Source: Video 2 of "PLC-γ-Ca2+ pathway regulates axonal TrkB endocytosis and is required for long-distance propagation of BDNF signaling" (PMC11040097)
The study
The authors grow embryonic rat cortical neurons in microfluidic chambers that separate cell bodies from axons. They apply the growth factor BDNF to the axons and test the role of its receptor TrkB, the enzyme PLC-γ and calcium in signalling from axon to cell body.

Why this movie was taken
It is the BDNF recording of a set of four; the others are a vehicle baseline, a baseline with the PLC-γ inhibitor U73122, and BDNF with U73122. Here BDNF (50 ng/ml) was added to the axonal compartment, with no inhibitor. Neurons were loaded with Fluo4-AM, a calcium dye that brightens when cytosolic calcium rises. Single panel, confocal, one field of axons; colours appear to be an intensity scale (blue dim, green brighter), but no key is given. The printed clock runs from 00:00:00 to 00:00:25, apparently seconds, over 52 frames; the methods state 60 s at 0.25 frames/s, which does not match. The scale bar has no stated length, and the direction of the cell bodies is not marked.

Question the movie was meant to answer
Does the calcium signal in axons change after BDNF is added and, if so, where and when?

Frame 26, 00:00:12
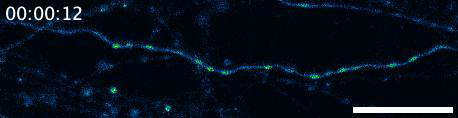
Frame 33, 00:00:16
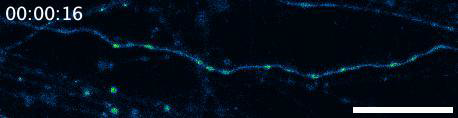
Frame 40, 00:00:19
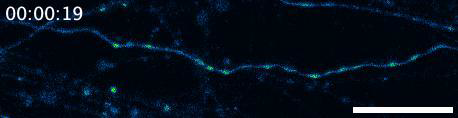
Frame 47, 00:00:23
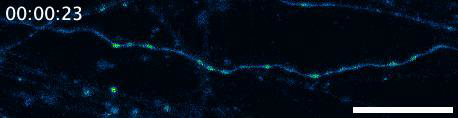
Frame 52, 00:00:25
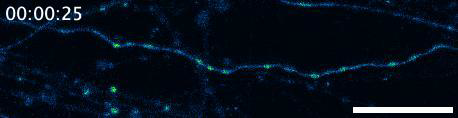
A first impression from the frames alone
The axon stays in a high-calcium state for the rest of the movie, like a bistable switch. Seen in frames: after the front passes, shaft and varicosities stay far above their early level to the last frame, with only slight, even fading and no second front. Established: pumps, ER uptake and mitochondria usually clear a single release or spike within seconds. Inference: a trigger appears to hand over to a maintaining source such as store-operated or TRP-channel entry, continued IP3 production or tonic firing. A persistent high state could deliver a longer calcium signal than a pulse. Early axonal injury with failed clearance would look similar, and that alternative has not been excluded.

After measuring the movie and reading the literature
One axon stays calcium-bright after the wave passes
In the one BDNF-alone movie, one axon lit up with calcium along its visible length and stayed lit to the end, probably about 100 seconds; the paper's averaged graph already shows a lasting rise, and nothing was tested that would show a self-sustaining switch.

The tests that would decide between a switch and a slow response, washing out BDNF or blocking calcium entry during the high state, are not reported and cannot be done on a movie. What follows rests on one axon in one BDNF-alone movie.

The first reader saw correctly that this axon does not go dark after the front passes. Its signal rises from 11.1 to 42.3 display units and is still 36.1 at the end, 80% of the rise; 9 of 9 segments keep 78-87%. There is one front and no second one. Each position switches on within about two frames and then fades smoothly. None of seven other traced structures makes a comparable step; one dim process climbs gradually to 1.4x, in a place that also brightened before BDNF. The held rise is absent from all three other movies, though Video 3 brightens by 16% without BDNF.

Figure 4A's labels put frames about 3 s apart, so the front moves about 3.2 um/s and the high state lasts about 100 s (inference).

Is it a switch? A decay towards a raised level fits clearly better than a single decay to baseline (AICc difference 9-10), but the signal is still falling in the last third of the movie. A second, slower recovery beyond the recording is therefore open. No washout is described, so a continuing response to a continuing stimulus is enough. In hippocampal terminals BDNF's Fluo-4 signal peaks within 30 s and takes up to 5 min to return, largely through TRPC-like entry; a 100-s view of such kinetics would look maintained. Nicotine evokes PLC- and IP3-receptor-dependent axonal calcium for up to 30 min, so long axonal calcium is not new in kind.

Injury remains a live rival. One axon responds, and its signal was creeping upward before the front, perhaps before BDNF, although refocusing between recordings could contribute. There is no widening, beading or break by the end, but the recording is too short to exclude them later. Dye compression and firing are also untested.

The source paper already plots the outcome: its BDNF mean stays at 1.35-1.45 to the end over 8-12 axons. With U73122 the mean is far lower, though it too drifts to about 1.1-1.15 late. The text calls the signal a transient and, in the passages read, does not discuss non-recovery; the model figure shows only an increase. What is left is modest: in its own example and graph, the paper's 'transient wave' is a front followed by a lasting, slowly fading elevation. Bistability is an untested idea that I hold at about 5%.

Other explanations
1) Injury or failed clearance in one axon (about 20%). For: 1 axon responds; pre-front creep (x>330: about 6.1 early V1, 7.0 end V1, 7.9 start V2, 9.5 before the front; whole-axon slope +0.107/frame, interval 0.068-0.145), although refocusing between recordings could contribute. Against: no widening, beading or break by the end; mean plateau over several axons and its reduction with U73122. Too short to exclude later degeneration. 2) Tonic or burst firing with calcium summation (about 15%). For: 3-s frames would blur spikes. Against: the front is far too slow for action potentials, so firing could maintain but not carry it. 3) Dye effects (near-saturation, slow unbinding, compartmentalised dye) flattening a decay (about 10%). For: varicosities fade less than shaft and kept fraction depends on channel, 78-90%. Against: no display clipping; fade visible. 4) Self-maintaining bistable state (about 5%). For: sharp front, 9 of 9 segments high, raised-offset fit preferred (AICc difference 9-10). Against: still falling in the last third; stimulus never removed. 5) Gain, focus, drift or splice artefact (<1%).

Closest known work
Nearest besides the source: PMC5364187 (opened): BDNF raises Fluo-4 in hippocampal presynaptic terminals (n=7), dF/F 0.07, peak within 30 s, slow return to baseline by 5 min, mostly blocked by SKF96365. Same ligand and dye, minute-scale signal; differs in tiny amplitude, no front, and shown recovery. Source PMC11040097 (opened): same axon, lasting mean in Fig. 4B. PMC3857818 (opened): nicotine gives hippocampal axonal calcium for up to 30 min needing PLC, CaMKII and IP3 receptors; focal and oscillating, other ligand. PMC5670157 (opened): BDNF raises calcium spike frequency in motor growth cones. PMC4224130 (opened): calcium-dependent BDNF nitric oxide signal in somata and dendrites. PMC8973397 (opened): calcium rise in cut sensory axons before degeneration. PMC3264548 (abstract only): calcium waves after axotomy in fly larvae. Left as new: only the single-axon description that the front leaves an unrecovered, slowly fading elevation in 9 of 9 segments.

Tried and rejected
Global gain or bleaching: rejected. Repeated or spliced frames: none. Beading or swelling: none. Video 3's apparent rise (19% of pixels >1.5x): mostly about 2 px vertical drift; after correction no held doubling, but its median structure brightness still rose 16% without BDNF, so small slow rises are not BDNF-specific. Vertical process rising 1.4x: slow, no step, and the Video 1 difference map also shows a rise there, so not counted. Oscillation in the plateau: none resolved (lag-1 autocorrelation -0.17). Printed clock as real time: rejected for about 3 s/frame. My first reading that the fits barely differ was wrong: AICc favours the offset by 9-10.

